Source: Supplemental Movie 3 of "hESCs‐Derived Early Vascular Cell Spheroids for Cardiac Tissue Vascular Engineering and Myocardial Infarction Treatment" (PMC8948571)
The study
The authors differentiate human embryonic stem cells (line H9) into cardiomyocytes and into early vascular cells (EVCs, a population containing CD34+ vascular progenitors), combine them in 3D culture in hydrogel, and examine the tissues that form.

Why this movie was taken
It is part of the description of the co-culture. Cardiomyocytes and dissociated day-5 EVCs were mixed 7:3, about 10,000 cells per hanging drop, left 2 days to aggregate, then embedded in a Collagen I-Matrigel matrix in medium with VEGF-A, FGF-2 and a small-molecule inhibitor (SB431542) meant to induce endothelial differentiation. The movie shows live cell aggregates in the gel, in a single transmitted-light view labelled 10×, with no fluorescent marker, so cell types cannot be told apart by colour. Time since embedding, frame interval and scale are not given; no clock or scale bar is visible in the first and last frames. About half of the frames are repeats.

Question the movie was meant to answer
What do the co-cultured aggregates look like in the gel, and does anything in them move or change during the recording, and if so where and in what pattern?

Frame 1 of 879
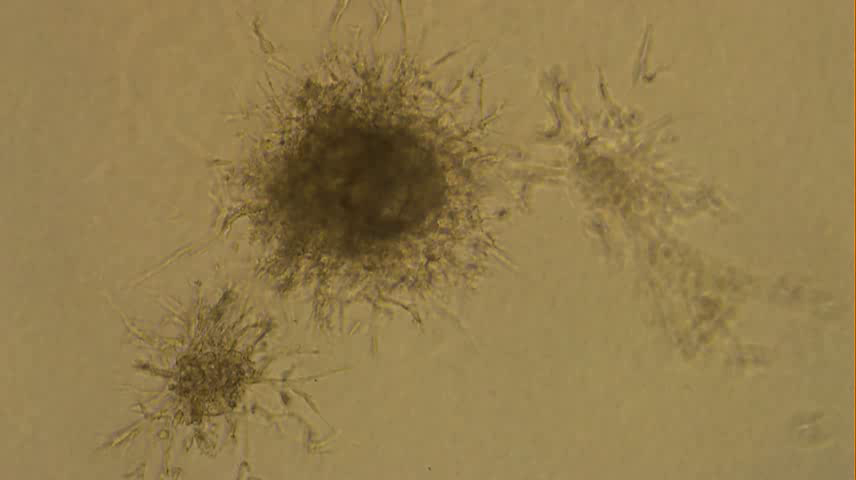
The cells here are human cardiomyocytes and early vascular cells, mixed 7:3, which adhered to one another in hanging drops and now sit in a Collagen I-Matrigel matrix. Cardiomyocytes from stem cells typically contract spontaneously: calcium released in each cycle drives their sarcomeres, and gap junctions can synchronise neighbours. Vascular progenitors respond to VEGF-A and FGF-2 by migrating and sprouting into matrix, while SB431542 blocks TGF-β/activin type I receptors and so favours endothelial over mesenchymal fate. The recording tests whether one tissue can do both, beating in the core while sprouting at the rim.

The cells have already invaded the gel, so embedding was not recent. The largest aggregate keeps a compact core, too thick to pass much light, inside a loose mantle of cells that sends thin, often branched processes outward in all directions. A smaller neighbour has a less dense centre and proportionally longer radial sprouts. A third, looser group lies partly out of focus, at another depth in the gel, and strands span the gap toward the large aggregate, perhaps an early bridge. The sprouts are probably endothelial, but stromal cells or cardiomyocyte-associated fibroblast-like cells could look alike without markers. One still frame cannot show whether the core beats.

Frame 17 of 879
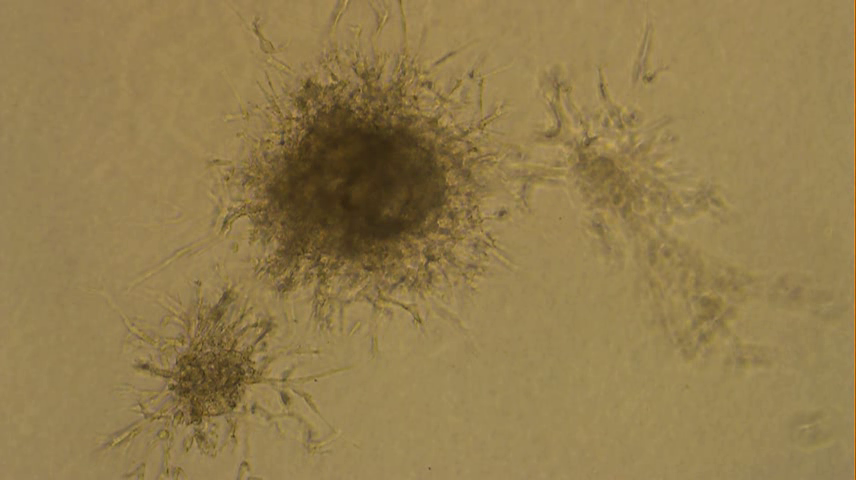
The aggregates hold still over this interval, with no contraction or sprout growth that I can resolve. The large core keeps its outline, and the sprouts in its mantle, including the long process reaching out beside the smaller aggregate, keep their attachments, bends and tip positions. The smaller aggregate's radial sprouts and the strands toward the looser group are also unchanged. Slight differences in core texture and the clearer thin processes cannot be read as movement or growth, because the opening frame is more coarsely compressed.

Sprout extension through collagen generally takes hours, so static tips would be expected if this is a short, real-time recording, but the frame interval is unknown. Beating is not ruled out: cardiomyocytes in the core could be resting between contractions, or shortening too little to shift the surrounding cells visibly. A beat should appear as a brief, reversible displacement that recurs in the same place.

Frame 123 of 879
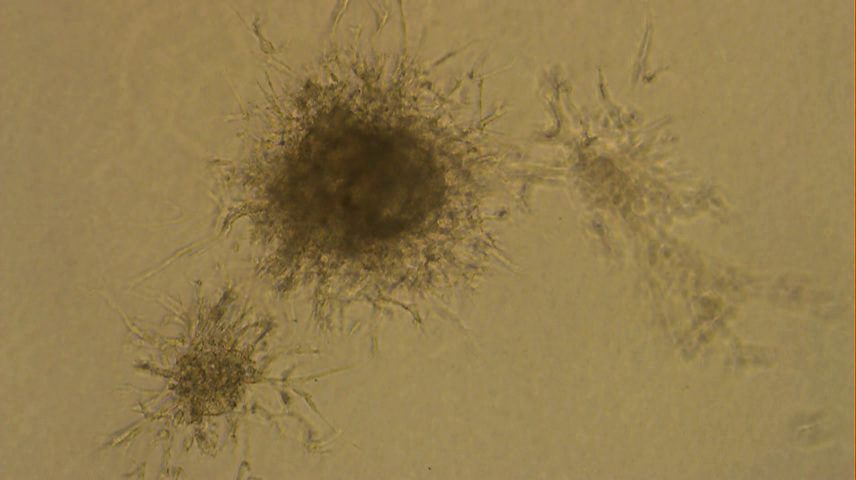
The cardiomyocytes in the looser group's dense head beat once. From about frame 26 its cells crowd inward from all sides, by roughly 1% of the head's radius at peak near frame 33, and they return to their starting places by about frame 45. A fast inward pull with a slower return at a fixed centre is what sarcomere shortening and relaxation should produce. The bridging strands and the facing flank of the large aggregate are drawn toward the head and released with it, so the force reaches neighbouring tissue through strands, gel or both.

The large aggregate and its smaller neighbour do not shorten with this beat, so the head is not driving them electrically. Near frame 49 the tissue shifts faintly toward the gel beyond the smaller aggregate, with no centre in view, perhaps pulled by another body outside the field.

All three bodies then rest until about frame 121, when the large aggregate starts its own contraction. Its mantle is already moving inward at frame 123. No sprout grows or retracts.

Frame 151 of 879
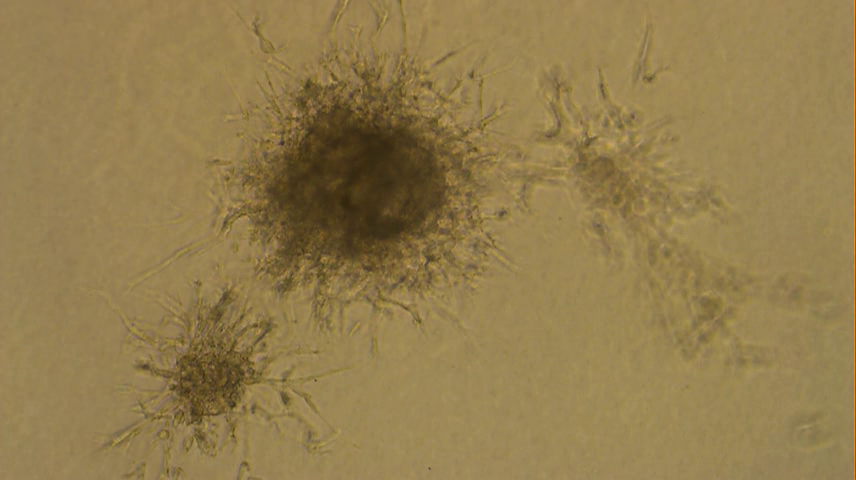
The large aggregate beats as a whole. Its mantle is drawn inward from every side, furthest near frame 127, half released by about 132 and nearly back in place by 141. The movement is about 1% of the aggregate's radius, too small to see easily between two stills. It converges on the flank facing the smaller aggregate, not on the middle of the dark core, so the strongest or best anchored cardiomyocytes probably lie there.

The contraction tugs on its surroundings. The smaller aggregate slides bodily toward the large one while its own cells keep their spacing, so it is being dragged and is not beating. The bridging strands and the looser head also move toward the large aggregate, then return. The sprouts are therefore anchored in a gel that gives and recoils elastically.

The core's mottling softens during the beat, partly because compression blurs moving dark tissue.

From about frame 148 the smaller aggregate begins its own contraction, and by 151 it is most of the way to full shortening. It fires well after the large aggregate has relaxed, which argues against one shared pacemaker with fast electrical coupling.

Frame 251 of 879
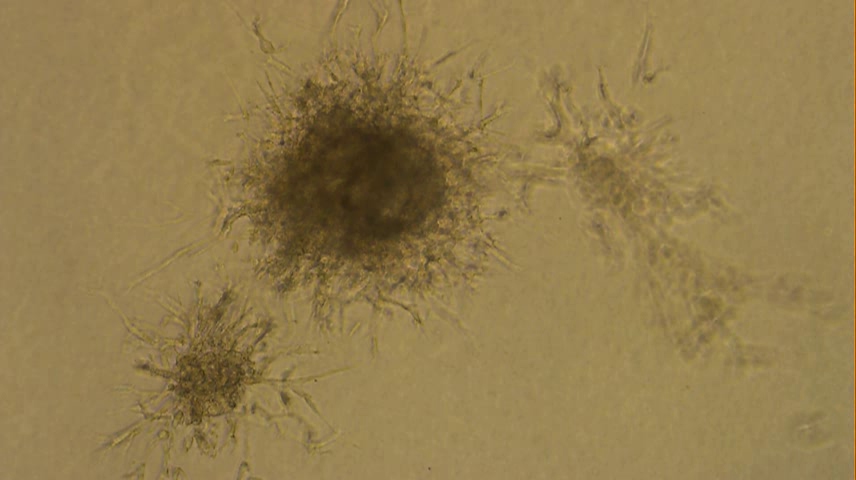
Two more beats follow in different bodies. The smaller aggregate completes the contraction it had begun: its cells are closest together near frames 153 to 155 and are back in place by about 165. It shortens around its own centre, so this body also contains working cardiomyocytes, despite its modest size and long sprouts. The large aggregate barely moves, apart from a slight pull on the flank facing it.

The looser head then contracts from about frame 166, peaks near 175 and relaxes by about 189. This is 142 frames after its previous beat, with the same centre and similar size, which establishes it as a repeating contraction. It again draws in the bridging strands, the large aggregate's facing flank and the group's own tail.

Near frame 195 the tissue shifts faintly toward the gel beyond the smaller aggregate, as it did near frame 49. The return of the shift at a similar spacing favours a contracting body outside the field over a random jolt.

The three visible bodies rest for the remainder, with no sprout growth or retraction.

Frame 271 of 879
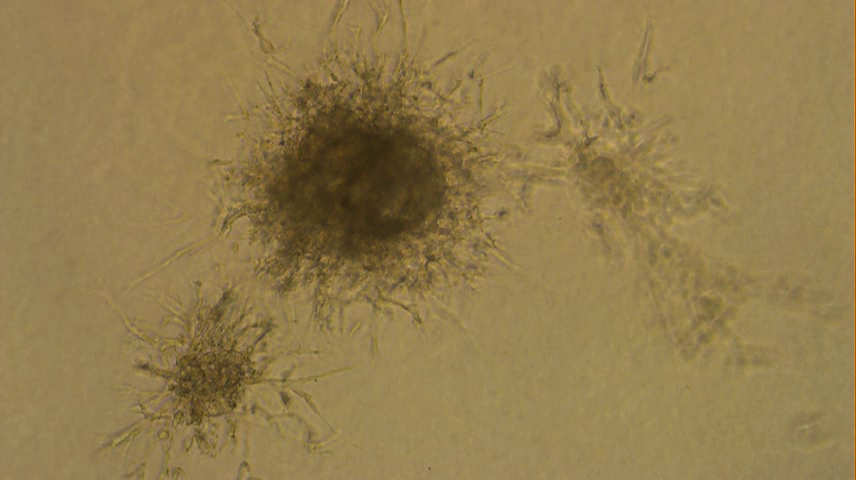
The large aggregate, its smaller neighbour and the looser head all rest together over this short stretch, with their cells, sprouts and bridging strands in place. This is the pause between beats. Each body relaxed fully after its last contraction, and none has begun the next.

The rest is expected. The looser head spaced its first two beats about 140 frames apart and stayed shortened for only about 20 of them, so its cardiomyocytes spend most of each cycle relaxed. In stem-cell-derived cardiomyocytes, slow spontaneous depolarisation during such pauses usually brings the cells back to firing threshold, but nothing here reports voltage or calcium.

The unloaded sprouts keep the same bends and tips they had before the beats, so repeated pulling has not visibly displaced them. Their lack of growth also fits a short recording.

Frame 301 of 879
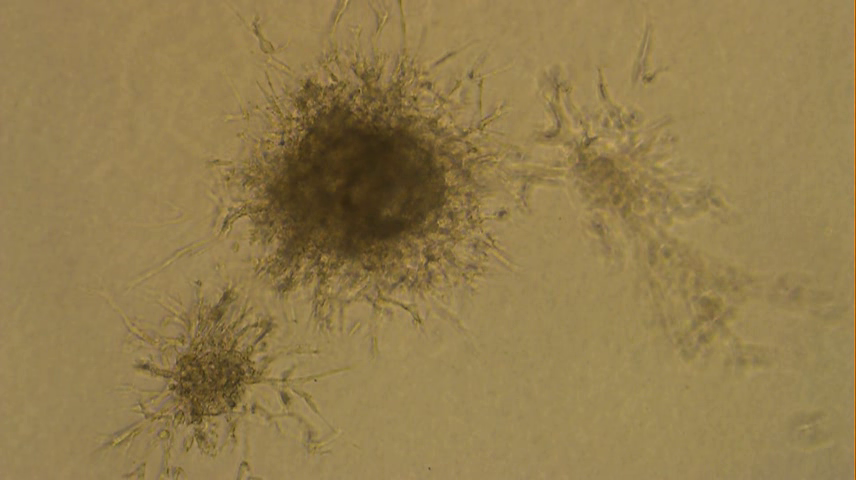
The smaller aggregate beats for the second time. Its cells move inward from about frame 292, are closest near 297 and are already spreading apart at 301. This comes 142 frames after its previous peak, so it keeps a slow, fairly regular rhythm of its own.

Before it has relaxed, the large aggregate starts to contract at about frame 300, and by 301 it has covered over half of its inward movement. The bridging strands and the looser head begin to follow it, while the head itself is not yet shortening.

The two contractions overlap here, although in the previous round the large aggregate fired first and the smaller one followed about 28 frames later. The order has reversed, so neither body consistently triggers the other. The overlap is probably two separate rhythms drifting past each other. A mechanical nudge from the smaller aggregate cannot be excluded, because in other work paired cardiac spheroids without direct contact could beat together through a shared mechanical support [PMC8313529].

The sprouts show no growth or retraction.

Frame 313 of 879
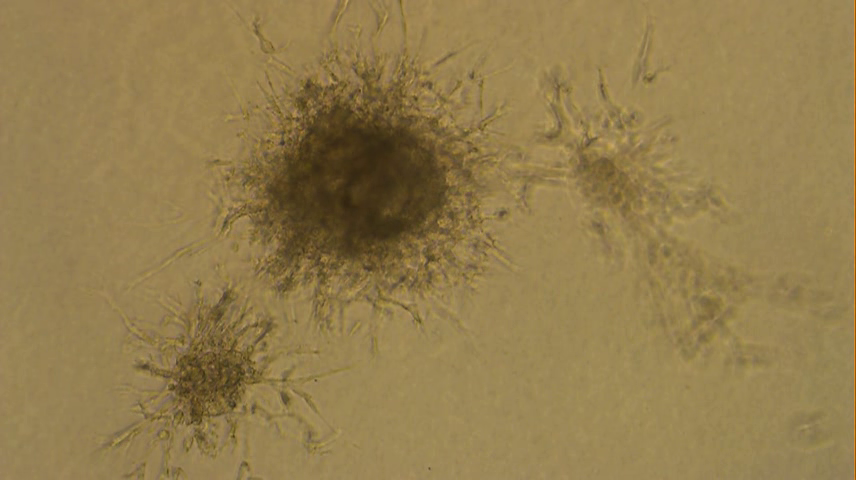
The large aggregate reaches full contraction near frame 305 and passes the pull on while it relaxes. This is its second beat in view, 178 frames after the first, with the same inward movement toward the flank facing the smaller aggregate. The smaller aggregate has just finished its own beat and is dragged toward the large one with its cells evenly spaced.

The looser head starts to contract at about frame 306 and is at its peak at 313, when the large aggregate has released most of its shortening. The bridging strands show the handover clearly. They are pulled toward the large aggregate near 305 and then swing toward the looser head by 313. They therefore carry, or move with, force from both bodies.

The three bodies have now fired in quick succession, smaller, large, then head, with peaks about eight frames apart. This could look like a travelling wave, but the previous round ran large, smaller, head with much longer gaps. Independent rhythms that happen to align are the simpler reading. The core's softened mottling accompanies the beat and is not a separate event.

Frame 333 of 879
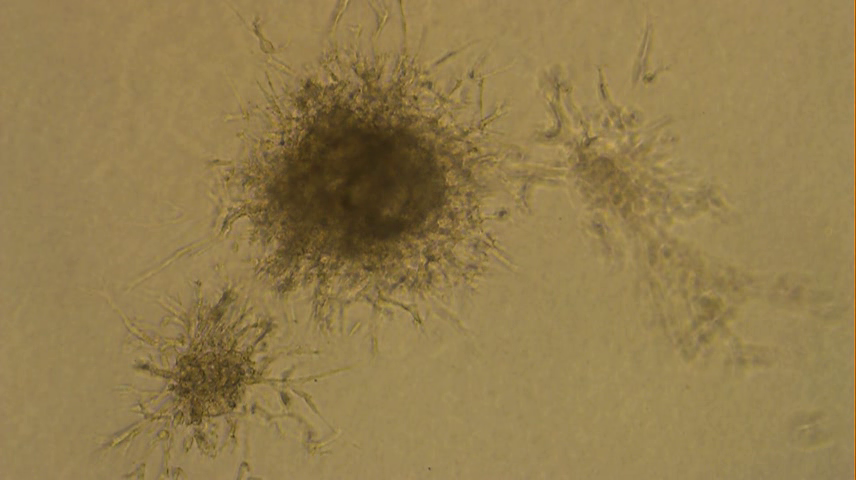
The tissue relaxes after the run of beats. The looser head is fully shortened at the start and lets go over the next ten to fifteen frames, and its cells regain their spacing by about frame 327. The large aggregate gives up its last trace of shortening over the same period. The bridging strands and the large aggregate's facing flank, which had been drawn toward the head, slide back to their resting places.

The return is slower than the inward pull, which takes only about six frames. That asymmetry is typical of cardiac muscle, where calcium must be pumped back into stores before cross-bridges detach, and elastic recoil of the gel and cells probably helps restore the shape.

The smaller aggregate stays relaxed, and no sprout grows or retracts. By frame 333 all three bodies are at rest.

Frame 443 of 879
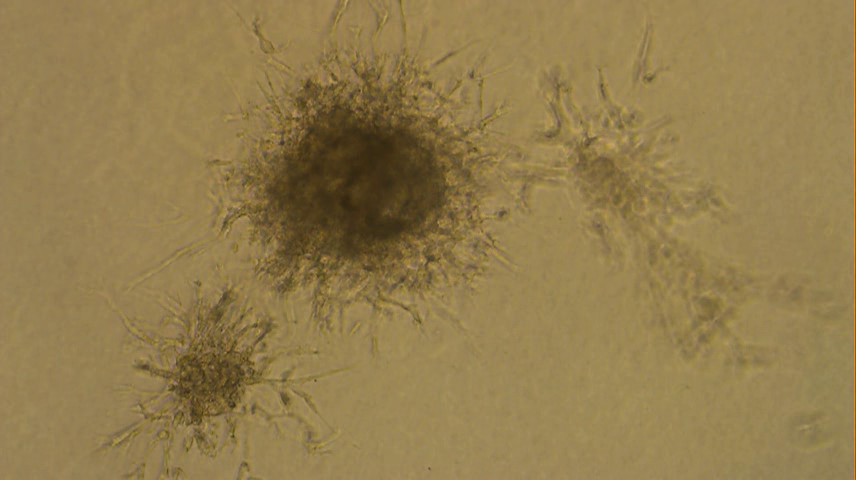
The three bodies rest for almost this whole interval, the longest shared pause so far. None of them shows its inward, recentring movement until about frame 442, when the smaller aggregate starts to contract, reaching about half of its usual shortening at 443.

A pause this long is possible because the previous beats fell close together, so all three bodies entered their resting phase at nearly the same time. The cardiomyocytes are working but beat slowly. The smaller aggregate returns about 150 frames after its last start, close to its earlier spacing.

Near frame 357 the tissue shifts faintly toward the gel beyond the smaller aggregate, most strongly at that end of the field, as it did near frames 49 and 195. None of the visible bodies shortens at that time, so the pull probably comes from another contracting body outside the field.

The sprouts facing across the gap neither lengthen nor bend, and the aggregates do not draw permanently closer.

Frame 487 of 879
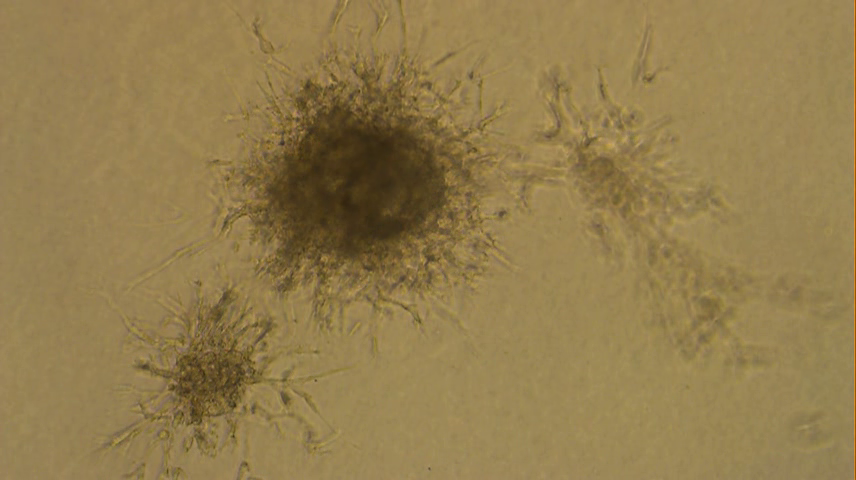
The smaller aggregate and the looser head beat in close succession, and the large aggregate then starts a beat separately. The smaller aggregate is fully shortened near frame 449, 152 frames after its last peak, and relaxes by about 461. The head begins to contract at about 446, peaks near 453, 140 frames after its last, and is back in place by about 465. It draws the bridging strands and the large aggregate's facing flank toward it, as before.

The large aggregate does not join in. It stays relaxed until about frame 486 and is well into its contraction at 487. The two outer bodies therefore beat almost together while the tissue between them stays still, which argues against conduction through the large aggregate. Their near coincidence is probably chance, since they fired about 20 frames apart in the first round and 16 in the second.

Rest from about 465 to 485 separates the events cleanly. The sprouts move with each pull and return, without growing or retracting.

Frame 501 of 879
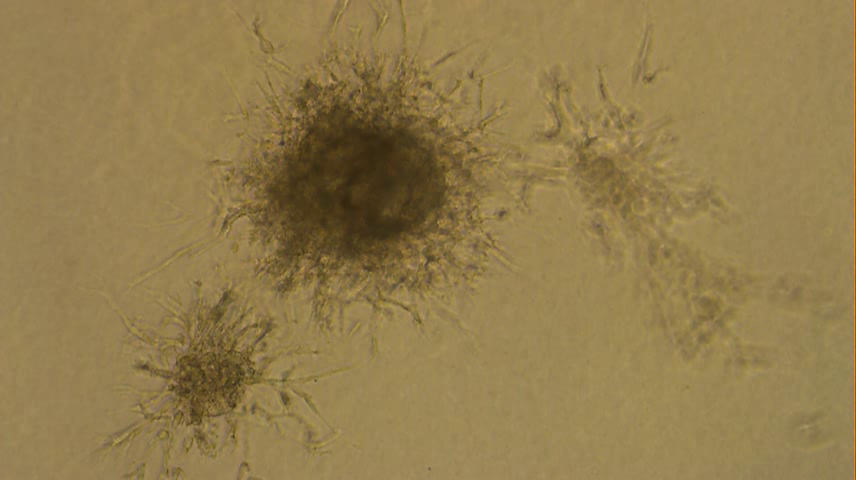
The large aggregate completes its third beat in view. Its mantle is furthest inward near frame 491, half released by about 496 and almost back in place at 501. The peak comes 186 frames after the previous one, which itself followed the first by 178, so this body keeps a slow rhythm distinctly longer than those of its neighbours.

The tissue again converges on the flank facing the smaller aggregate, to about the same extent as before. Recruiting the same site with the same force each time suggests that the cardiomyocytes inside this aggregate are well coupled to one another, even though the separate bodies are not in step.

Neither neighbour beats with it. The smaller aggregate is dragged toward it as one piece, and the looser head and bridging strands are pulled across the gap and then released. The sprouts ride along and recoil without visible growth, retraction or detachment.

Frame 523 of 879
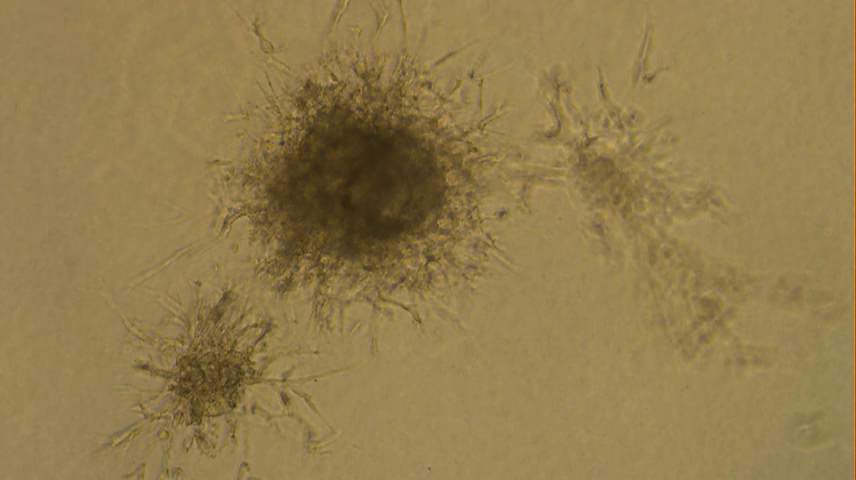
The large aggregate loses its last trace of shortening by about frame 505, and then all three bodies rest. The curved process at its edge, the sprouts of the smaller aggregate and the bridging strands settle back where they were before the beat, so the pull on them was elastic and left no visible displacement.

The rest fits the rhythms established so far. The looser head and the smaller aggregate last beat near frames 453 and 449 and usually wait about 140 to 150 frames, while the large aggregate has only just relaxed. None of them is due yet.

Faint changes in the dark core's texture here have no accompanying movement of its rim or mantle and can be set aside as compression. No sprout advances or retracts.

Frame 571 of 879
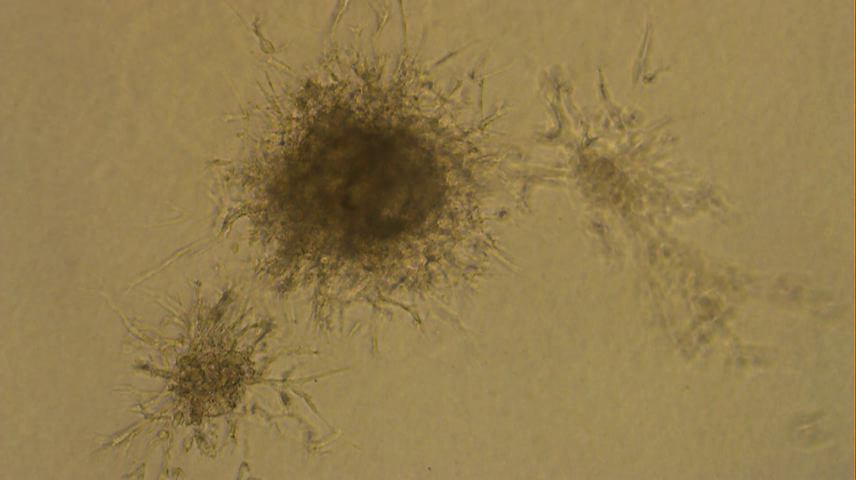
The looser head beats again, and it does so early. Its cells draw inward from about frame 562, are closest near 569 and are still mostly shortened at 571. The peak comes 116 frames after its previous one, compared with intervals of 138 to 142 before, so its rhythm is not fixed. Spontaneous pacemaking in immature cardiomyocytes varies from beat to beat, and the large aggregate's pull on the head near frame 491 might also have advanced the next beat. One short interval cannot separate these.

The bridging strands, the large aggregate's facing flank and the group's tail are drawn toward the head, as in its earlier beats. The movement fades across the large aggregate, and the smaller one hardly shifts, so the force is spread and lost with distance.

The large and smaller aggregates do not contract. The sprouts show no growth or retraction, and the changes in the core's dark lower margin come without local movement of its own.

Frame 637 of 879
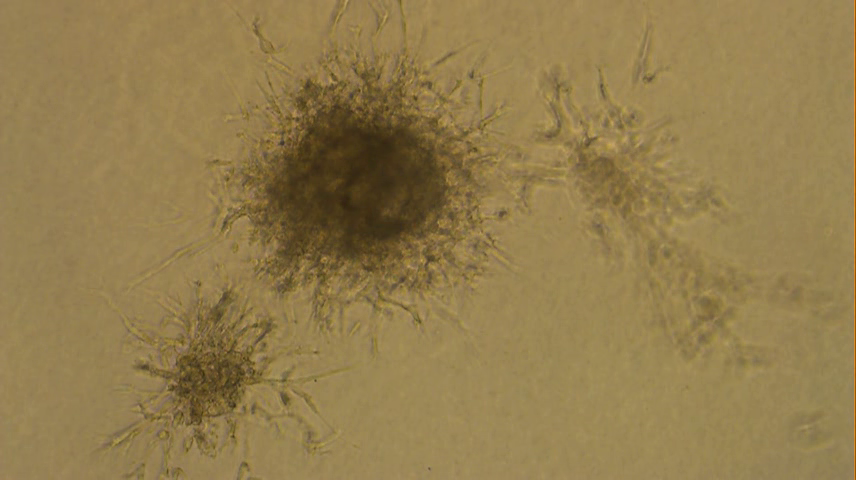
The looser head relaxes and the smaller aggregate then beats. The head's cells regain their spacing by about frame 585, and the strands and facing flank slide back with them. From about frame 596 the smaller aggregate's cells move in toward its centre, are closest near 601 and are back by about 617. This is 152 frames after its last peak, the same interval as before, and the movement is about the same size.

The smaller aggregate pulls its own radial sprouts inward while it shortens and slightly displaces the edge of the large aggregate facing it. The looser head hardly responds. Its reach is shorter than that of the large aggregate, probably because it contains fewer cardiomyocytes.

The large aggregate rests throughout. The thin spot in its core gains contrast gradually without its cells or rim moving inward, unlike the true beats, so compression explains that change better than contraction. No sprout advances or retracts.

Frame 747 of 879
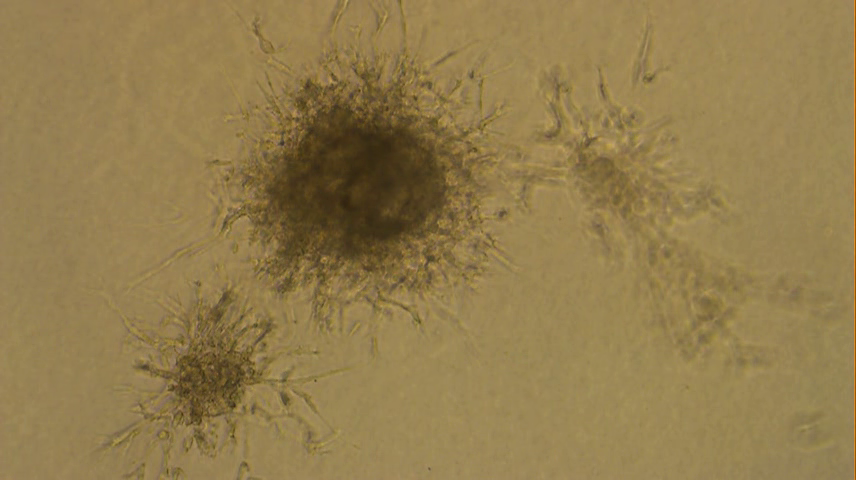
The two smaller bodies keep beating while the large aggregate falls silent. The looser head contracts from about frame 696, peaks near 703 and relaxes by about 717, crowding its cells inward and drawing in the strand roots, the tail and the facing flank of the large aggregate. The smaller aggregate follows from about 734, peaks near 739 and has nearly relaxed by 747. Their intervals, 134 and 138 frames, are close to those seen before.

The large aggregate last peaked near 491 and, at its earlier spacing of about 180 frames, should have fired near 670. It did not. Its pacemaking cells may have paused or slowed, or a wave may have failed to spread through the mass. Mechanical tugs from both neighbours clearly reach it without triggering a beat.

Near frame 645 the tissue again shifts faintly toward the gel beyond the smaller aggregate, without any visible body shortening, consistent with a further contracting body outside the field. Sprouts and strands return to the same places after each pull, with no growth.

